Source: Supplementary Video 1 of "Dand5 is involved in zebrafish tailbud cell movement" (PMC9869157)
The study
The authors film cells near Kupffer's vesicle (KV, the zebrafish left-right organizer) in living embryos and ask whether left-right signals affect how precursor cells in the tailbud behave.

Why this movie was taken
It is part of the basic description of wild-type embryos. A live Tg(sox17:GFP) embryo, mounted in agarose, was imaged by two-photon z-stacks (2 µm steps, 28°C) from the 13-somite stage. The GFP line was used as a KV reporter but also labels other cells: nearby non-KV tailbud cells (called NKSTCs) and endodermal gut precursors. Left panel: GFP in green over transmitted light. Right panel: the same GFP signal in grayscale. Dorsal view, anterior up, embryo's left on the left. The clock runs from 0 to 96 over 17 frames; it is printed with a seconds mark, but the methods (cycles of 3 or 6 min) indicate minutes. No scale bar is visible.

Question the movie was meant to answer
Where are the GFP-positive cells around the KV over time, and how do their positions compare between the two sides of the embryo?

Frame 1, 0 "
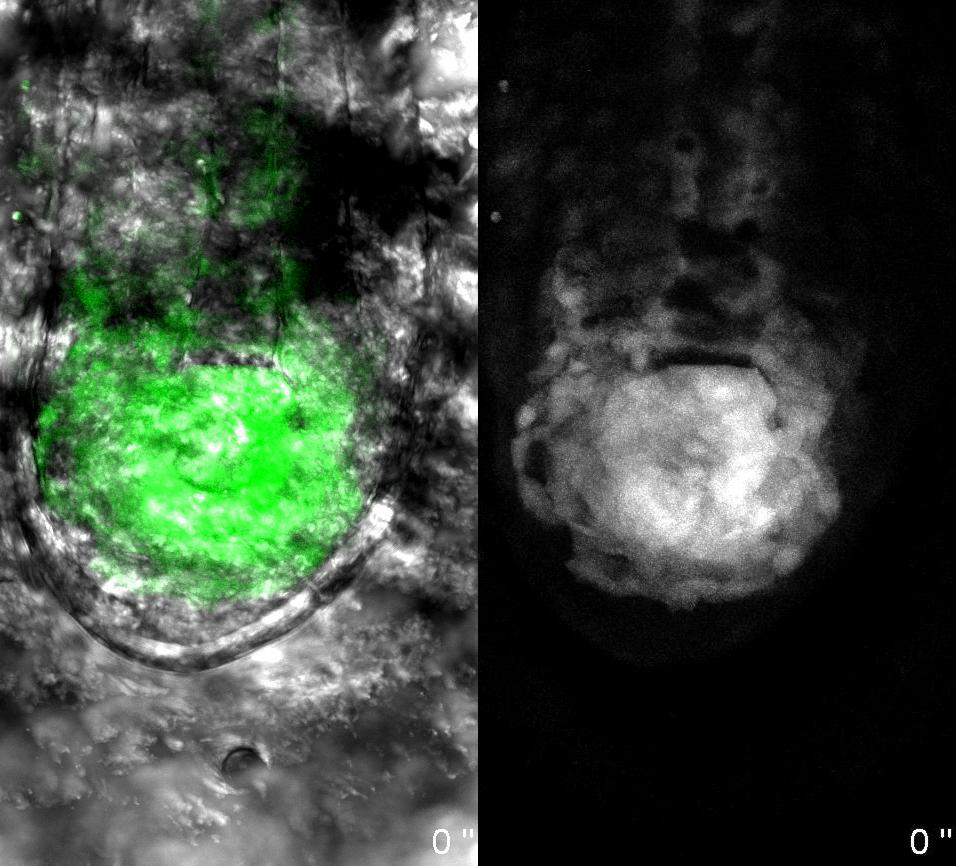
This is the zebrafish tailbud at about 13 somites, where the left-right organizer sits among cells still building the trunk and tail. Kupffer's vesicle (KV) forms from dorsal forerunner cells that become a ciliated epithelium around a fluid-filled lumen. From other work, its motile cilia drive a leftward-biased flow that lowers the Nodal antagonist dand5 on the left, so Nodal signalling spreads through the left lateral mesoderm. The sox17:GFP reporter marks KV cells, nearby non-KV tailbud cells (NKSTCs) and endodermal gut precursors. The movie follows where these cells lie and whether the two sides differ.

At the start, the KV region is a compact, strongly GFP-positive mass just behind the axial tissue, probably the notochord, whose borders run down to an unlabelled strip at the mass's front edge. No clear lumen can be distinguished, as signal from overlying or underlying cells may hide it. Dimmer cells, probably NKSTCs, surround the mass and continue forward on both flanks, while still fainter strands near the midline are likely gut precursors. The left flank holds a somewhat broader, more distinct group of labelled cells, but a single frame, possibly tilted, cannot establish a real asymmetry. GFP alone does not separate these populations, and flow is not visible here.

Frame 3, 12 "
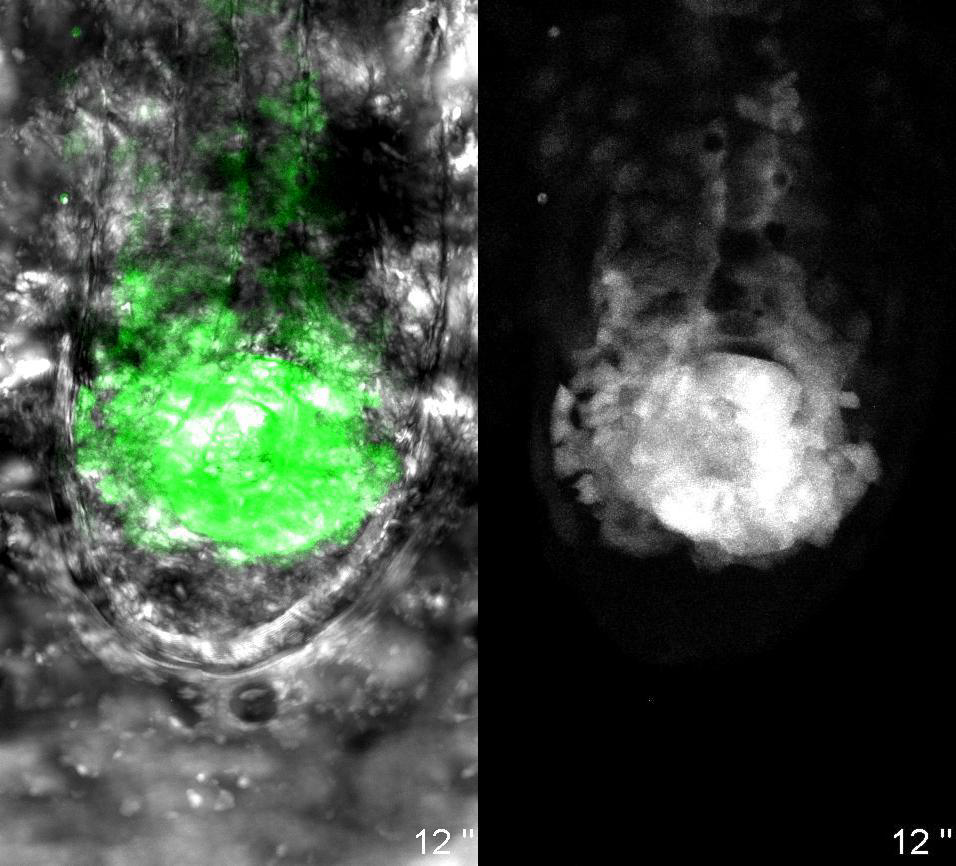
The dim cells behind Kupffer's vesicle (KV) are being gathered against it or pushed to its sides. At clock 0 a dim GFP-positive rim lined KV's rear; that rim is now thin, and a broader unlabelled zone separates the labelled cells from the tail tip. The tip has not moved and KV has barely shifted, so the zone widens because labelled cells left it, not because the tail grew. Some cells could also have left the imaged depth. In a companion embryo filmed from 10 somites, a cluster of NKSTCs lies behind KV, KV moves back through it, and cells then appear on both flanks. The rim here is probably the last of such a cluster.

KV now has a rounder outline with a somewhat dimmer centre, consistent with an epithelium around a lumen, though a better focal plane could give the same effect. The strip at its front edge has narrowed and curved, so KV and the axial tissue may be pressing more closely together.

On the left flank, probable NKSTCs now resolve as separate, irregular cells, suggesting loose, possibly motile contacts. This side still looks broader, but both flanks hold labelled cells and tilt remains possible. Farther forward, midline strands and a right-sided cell cluster are clearer, probably gut precursors.

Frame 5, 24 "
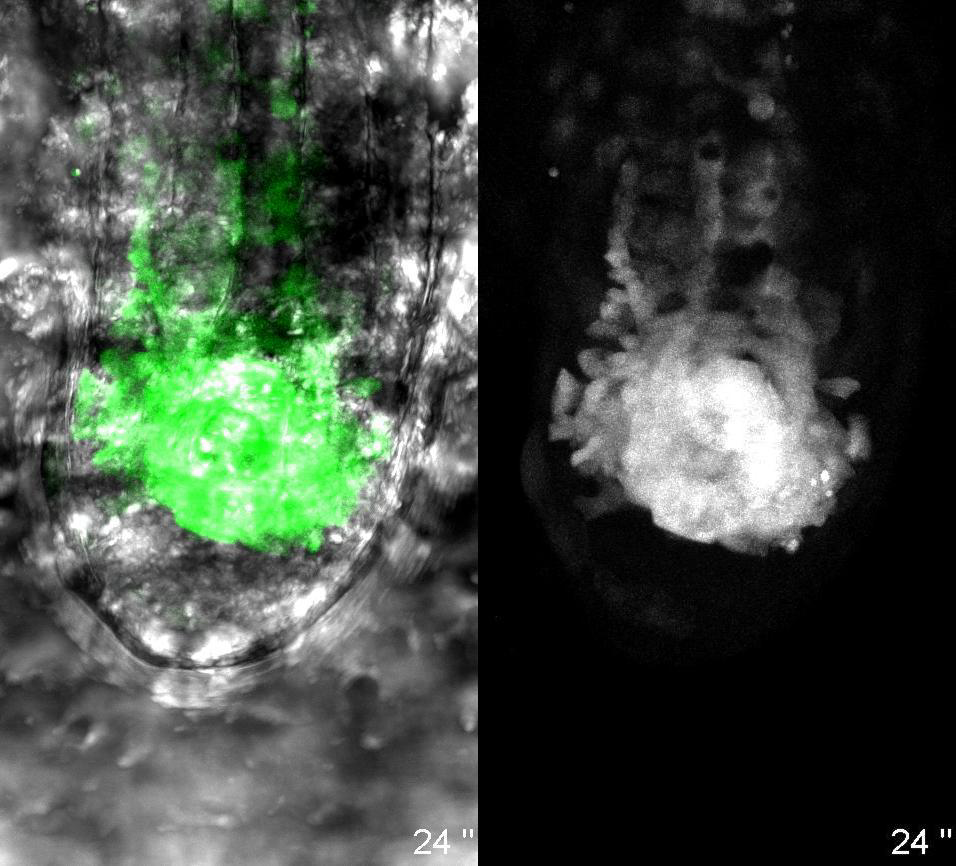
The labelled tailbud cells are rearranging around Kupffer's vesicle (KV) into a tighter core with a looser fringe. The dim cells at the left rear have largely drawn toward the core or left the imaged depth, so unlabelled tissue widens there while the tail tip stays nearly in place.

On the left flank, probable NKSTCs have sharpened into a narrow file running forward from KV, with tapered cells splaying outward behind it. Cells may be lining up along a tissue boundary, perhaps beside the presomitic mesoderm, but individual paths cannot be followed. The right flank also has separate, elongated cells, one of them now standing clear of the rest, yet no equally continuous file. The left-right difference is therefore clearer, though tilt could still exaggerate it.

A rounded contour now begins to show inside KV in transmitted light, with dimmer GFP near it, which may be the edge of a lumen. Farther forward, the right-sided cluster has dispersed to one prominent rounded cell, through movement, loss or a depth change.

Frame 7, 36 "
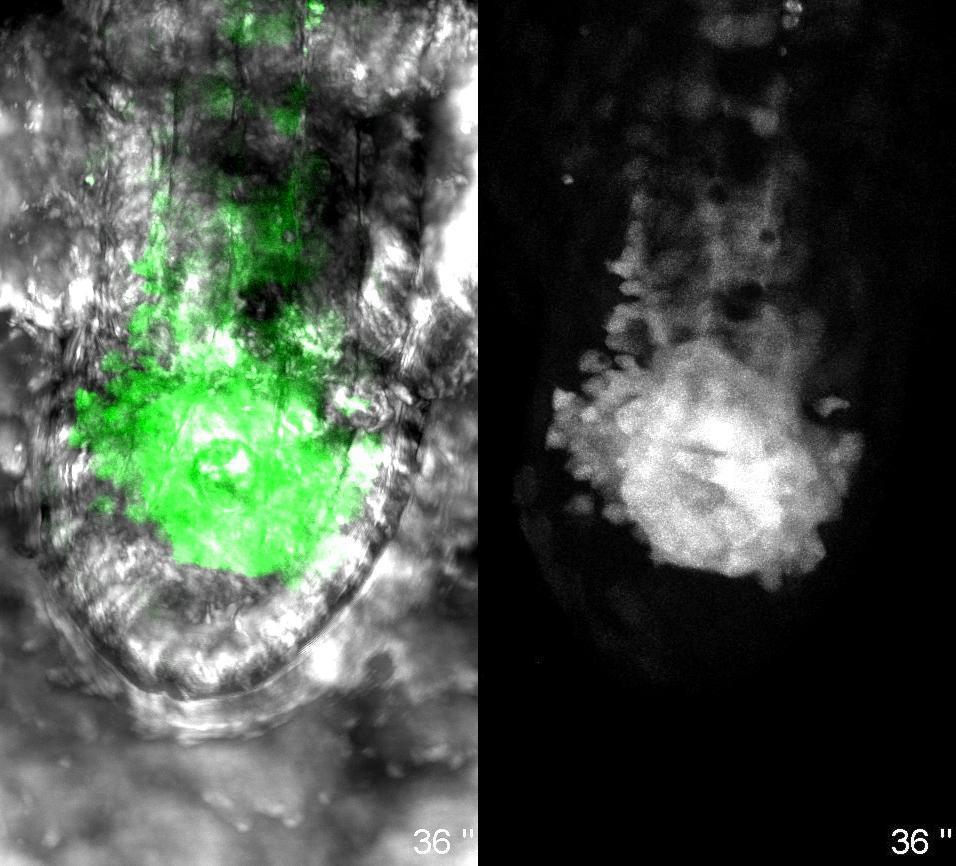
The tail has begun to extend, and Kupffer's vesicle (KV) moves rearward with it. Tip and KV have each shifted by about 8 µm (the scale is estimated from a companion movie), and the unlabelled gap between them is nearly unchanged. Midline cells ahead of KV have shifted even farther, whereas the left file has moved only about a third as far as KV. The axial tissue and KV are probably sliding back past the flank. In zebrafish, presomitic tissue can elongate by compacting and extending without new cells from tailbud progenitors (PMC7612712), so growth behind KV need not drive this; slight drift of the whole embryo adds to the shift.

In transmitted light, the rounded contour inside KV is now distinct, with dim slits in the GFP signal nearby, making a lumen more likely. Its apparent size cannot be compared reliably because focus also changes.

On the left, probable NKSTCs still form a file running forward, but its members look more separate and pointed or rounded, suggesting looser cell contacts. The dim patch at the left rear now appears as two small rounded cells, so those cells had not all joined the core. On the right, one labelled cell remains isolated at the flank and moves rearward almost as far as KV. The right still has no comparable file, so the left-right difference persists, though tilt remains possible.

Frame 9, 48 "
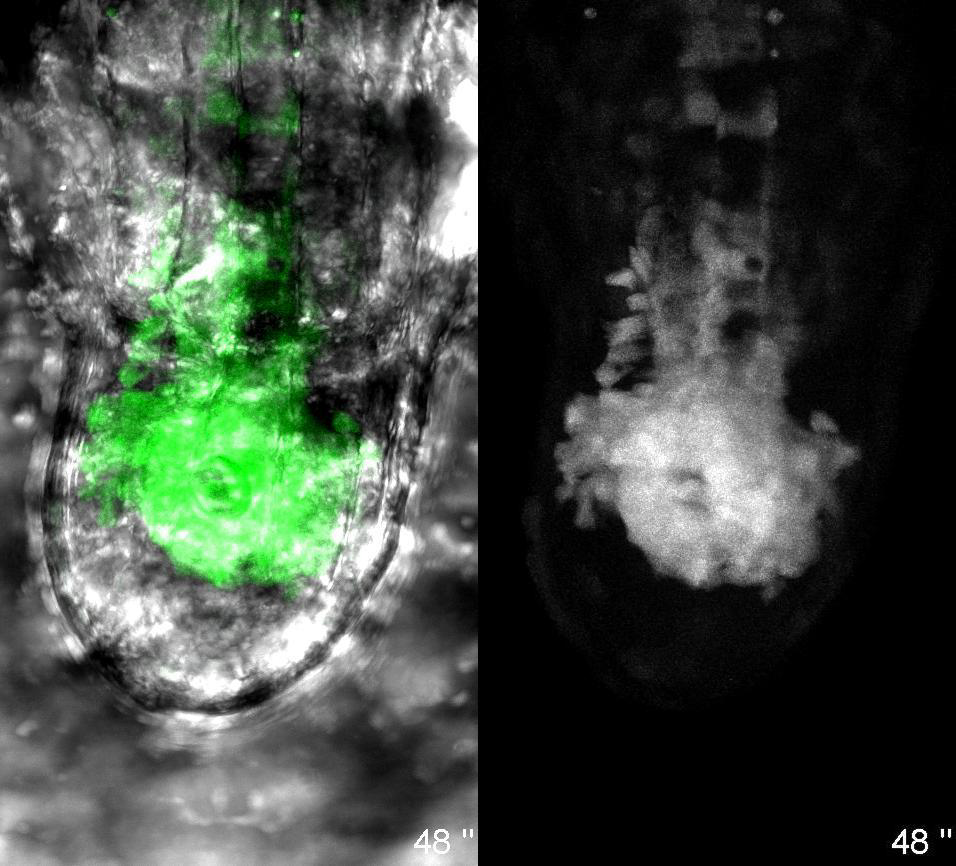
The tail keeps extending, but the labelled tissues do not move together. Midline cells ahead of Kupffer's vesicle (KV) shift rearward about as far as the tail tip, while the left file, KV itself and the cells farthest forward move roughly a third to a half as far. The midline cells therefore close on KV and slip past the file, although some embryo drift adds to every shift. A small gap in GFP now coincides with the rounded transmitted-light contour, strengthening the case for a KV lumen.

On the left, probable NKSTCs in the file have become closely stacked, tapered cells pointing sideways, and the rounded rear cells have been replaced by finger-like ones. Active protrusion could explain this, as could squeezing between tissues. On the right, labelled tissue ahead of KV has narrowed toward the midline, through convergence or a depth change, and still lacks a comparable file. The isolated right cell has shifted rearward and now lies beside the flank group.

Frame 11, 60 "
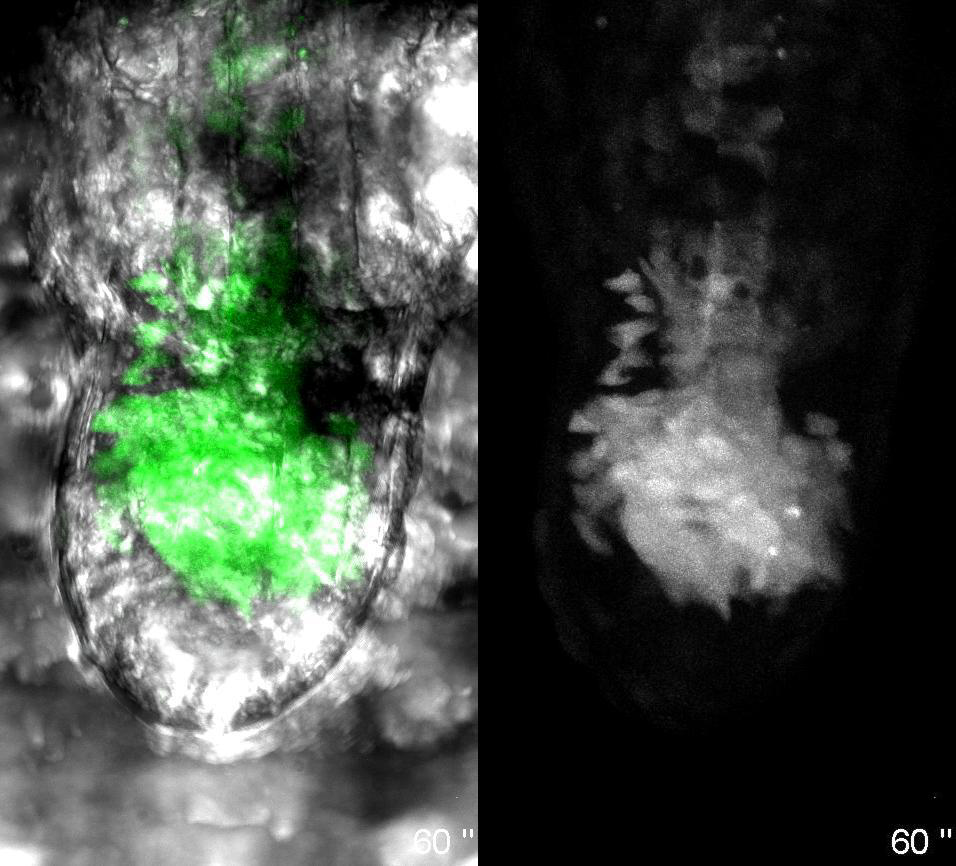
The labelled tissue around Kupffer's vesicle (KV) is loosening at its edges while the tail keeps extending slowly. The KV mass has lost its rounded outline, and its rear margin now carries pointed projections, with labelled cells reaching farther back on the right. Rear cells may be protruding or starting to leave the cluster, although cells entering the imaged depth could look similar. The rounded contour has faded to a flattened GFP gap nearer the rear. A KV lumen that is shrinking or changing shape would explain this, but so would a different focal plane. The timing fits shrinkage: in other embryos, KV collapses around the 14-somite stage and its cells then become migratory and sprout from the cluster (PMC12211557).

On the left, the file of probable NKSTCs has opened into separate, outward-pointing wedges, with unlabelled tissue now dividing several of them from the midline. They have barely moved while KV, the tail tip and the midline cells beside them have all shifted rearward. Neighbouring tissues probably slide past them or wedge between them. The right flank still has no matching file, so the asymmetry persists, with tilt unresolved.

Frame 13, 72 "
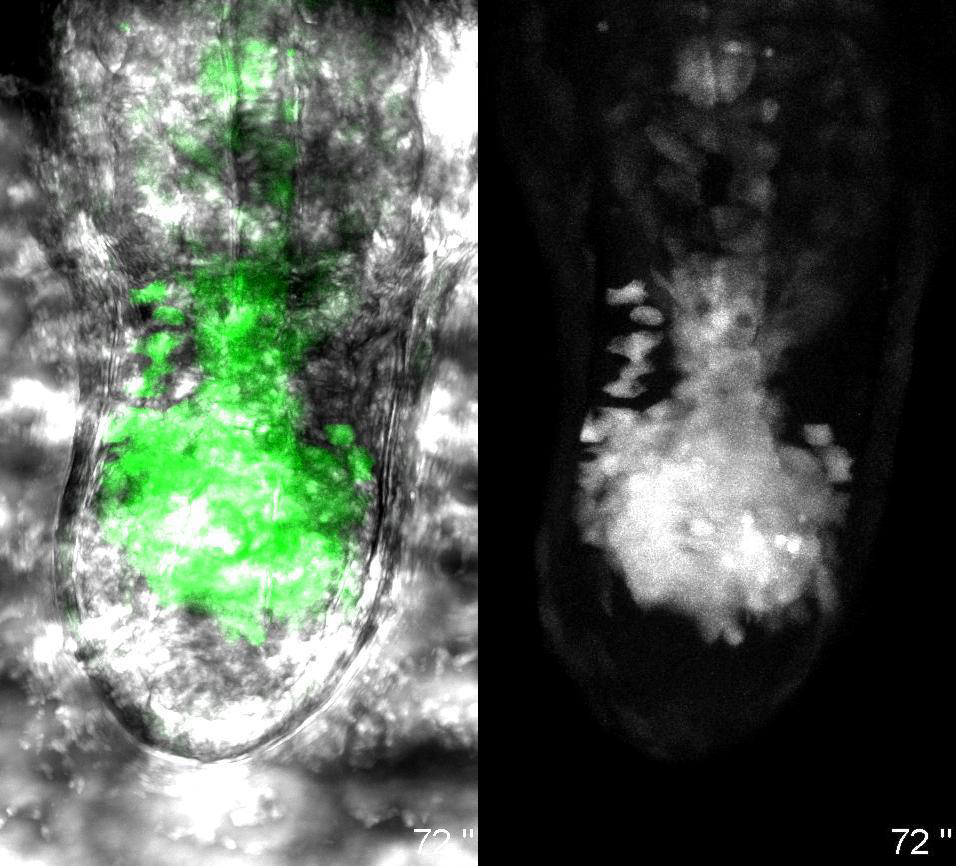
The left-flank cells, probably NKSTCs, are becoming a discrete chain while the tail keeps extending. The file's front cells have changed from wedges to an elongated cell and an oval one, and clearer unlabelled tissue now separates the file from the midline. The file moves rearward less than the tail tip, supporting slippage between tissues. Changing contacts or active motility could reshape these cells, though most of the change came late, alongside a general brightening that suggests altered depth or detection.

On the right, a few rounded cells stand out beside Kupffer's vesicle (KV), but no comparable file has formed, so the asymmetry persists, with tilt unresolved.

A rear projection persists and now ends in a blunt cluster, keeping pace with the tail tip; this fits cells trailing from KV rather than a fleeting protrusion, but not yet their departure. The rounded KV contour briefly became clear again before being obscured, so a change of focus hid it earlier, at least in part. It returned flatter than the round contour seen at 48, so a lumen that is shrinking remains possible.

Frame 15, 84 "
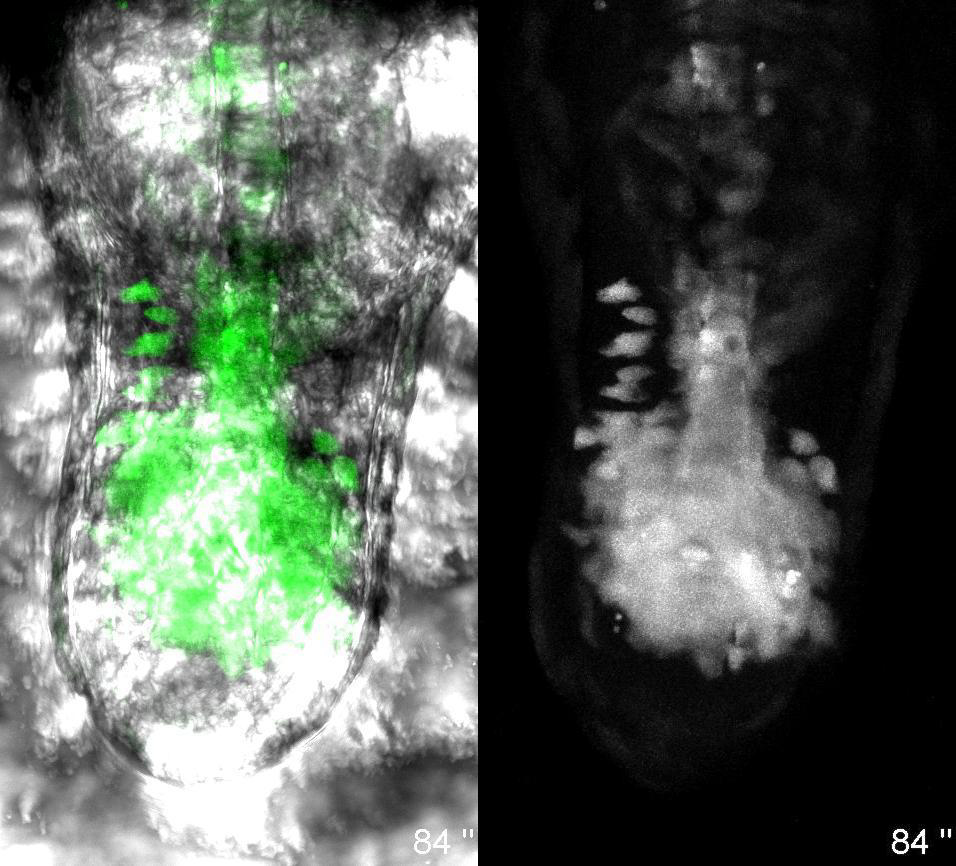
The tail is still extending, and the midline with Kupffer's vesicle (KV) is sliding rearward past the flanks. The left file, probably NKSTCs, has not moved rearward and the flank clusters have shifted only slightly, whereas KV has travelled about as far as the tail tip. Midline cells directly beside the file have shifted nearly as far as KV, so the difference lies between midline and flank rather than simply between front and back. Drift of the whole embryo alone would not produce it. The midline column ahead of KV now has straighter sides and is about a fifth narrower, consistent with cells converging as it lengthens slightly, though clearer focus may contribute.

The file's front cells have become smoother and stand side by side like wedges, while keeping their order and spacing. They may be held by surrounding tissue rather than migrating, but a cell crawling forward as fast as its surroundings move back would look the same. On the right, three rounded cells are now distinct beside KV, but no matching file has formed.

The KV mass looks longer and more evenly labelled, and its rounded transmitted-light contour is lost again. KV remodelling is possible, but focus could explain this too.

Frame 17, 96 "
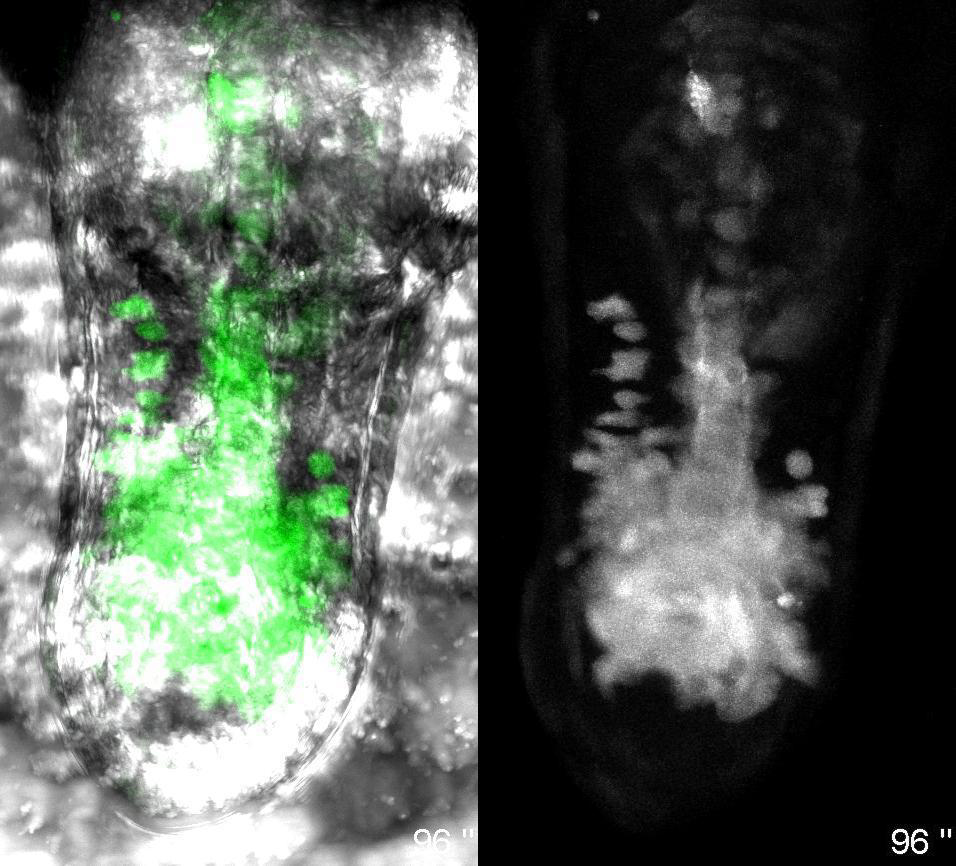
The tail keeps extending while the labelled cells beside Kupffer's vesicle (KV) separate further. KV and the tail tip move rearward together, the midline cells almost as far, the right flank cells about half as far and the left file least. Even the midline cells farthest forward shift more than the file, so midline and flank tissues are probably sliding past each other, with some drift. The midline column has narrowed again and lengthened slightly, which supports convergence.

On the left, the file's lobed fourth member resolves into two cells, more likely overlapping neighbours parting than a division. A finger-like cell beside KV becomes a small, detached rounded cell. On the right, one round cell moves clear of the other two. Probable NKSTCs therefore lie on both sides, but only the left has a file; its front cell now lies about 50 µm farther forward than the foremost right cell (scale estimated from a companion movie). One embryo, possibly tilted, cannot show that left-right signals cause this.

KV's rear margin is now deeply notched, suggesting that rear cells are spreading apart. In other embryos, KV cells disperse like this after their lumen collapses (PMC12211557). A dim central slit bordered by stronger GFP could be the remnant of the lumen, though focus may contribute and no open cavity is clear.

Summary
Kupffer's vesicle (KV) is a ciliated epithelium whose flow, known from other work, biases Nodal signalling to the left. In this embryo, sox17:GFP cells form a compact mass in and around KV at clock 0, with dimmer cells behind it and on both flanks. By 24, the dim rear rim has largely gone while the tail tip stays still, and probable NKSTCs on the left form a narrow file running forward from KV. The rim was probably the last of a rear NKSTC cluster like the one KV moves through in a companion embryo. From 24 to 96, KV and the tip move rearward together by about 50–60 µm (scale estimated from a companion movie). Midline cells ahead of KV move at least as far, the foremost right cell about half as far, and the left file only about 15 µm. Midline and flank tissues therefore probably slide past one another; drift alone would shift them equally. From 60 onward, the file separates into individual cells and the rear margin of the KV mass becomes irregular and notched. The midline column narrows by about a third between 72 and 96 while lengthening only slightly, consistent with convergence. A rounded contour suggests a lumen from 24, clearest from 36 to 48, and is no longer clear after 84. In other embryos, KV collapses around 14 somites and its cells then disperse (PMC12211557). Flow, signalling and cell fate are not visible.

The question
The movie answers this partly. GFP-positive cells surround KV, continue along the midline and lie on both flanks. The left flank is somewhat broader at 0 and carries a file from 24 onward. At 72 and 96, the file is a chain of separate cells, while the few rounded cells on the right remain close to KV. The foremost left cell leads the foremost detached right cell by roughly 40 µm at 24 and 50 µm at 96. Relative to KV, cells on both sides come to lie farther forward, the left ones more so; a companion movie of apparently the same embryo, with tracked cells, shows the same difference. So the position and arrangement of flank cells differ between sides in this embryo. Cell numbers cannot be compared, because the central mass is unresolved and tilt could hide right-sided cells. GFP alone cannot assign identity, and one embryo cannot establish a consistent bias or its cause.

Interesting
First, the left file keeps its order from 72 to 96 as KV and the midline move past it. Its cells may be held by neighbouring tissue, perhaps presomitic mesoderm, or may migrate forward just enough to offset the rearward movement. I am fairly sure of the stable order and the slippage, less of the cause. Tracking GFP cells against labelled mesoderm nuclei and membranes would test this.

Second, the KV mass develops rear projections from 60 and a deep notch by 96. This timing fits the reported KV collapse, after which its cells become migratory and join tail tissues (PMC12211557). Confidence is moderate to low, because cells entering the imaged depth could look similar and NKSTCs may lie at the same margin. Photoconverting KV cells and imaging an apical junction marker would separate these possibilities.

Third, the GFP-positive midline column narrows late in the movie, and by 96 it lies roughly between the probable notochord borders. It could contain gut precursors beneath the notochord, or tailbud cells joining axial tissue. I am fairly sure of the shape change, but not of identity. Optical cross-sections with notochord and endoderm markers, plus lineage tracing, would resolve this.

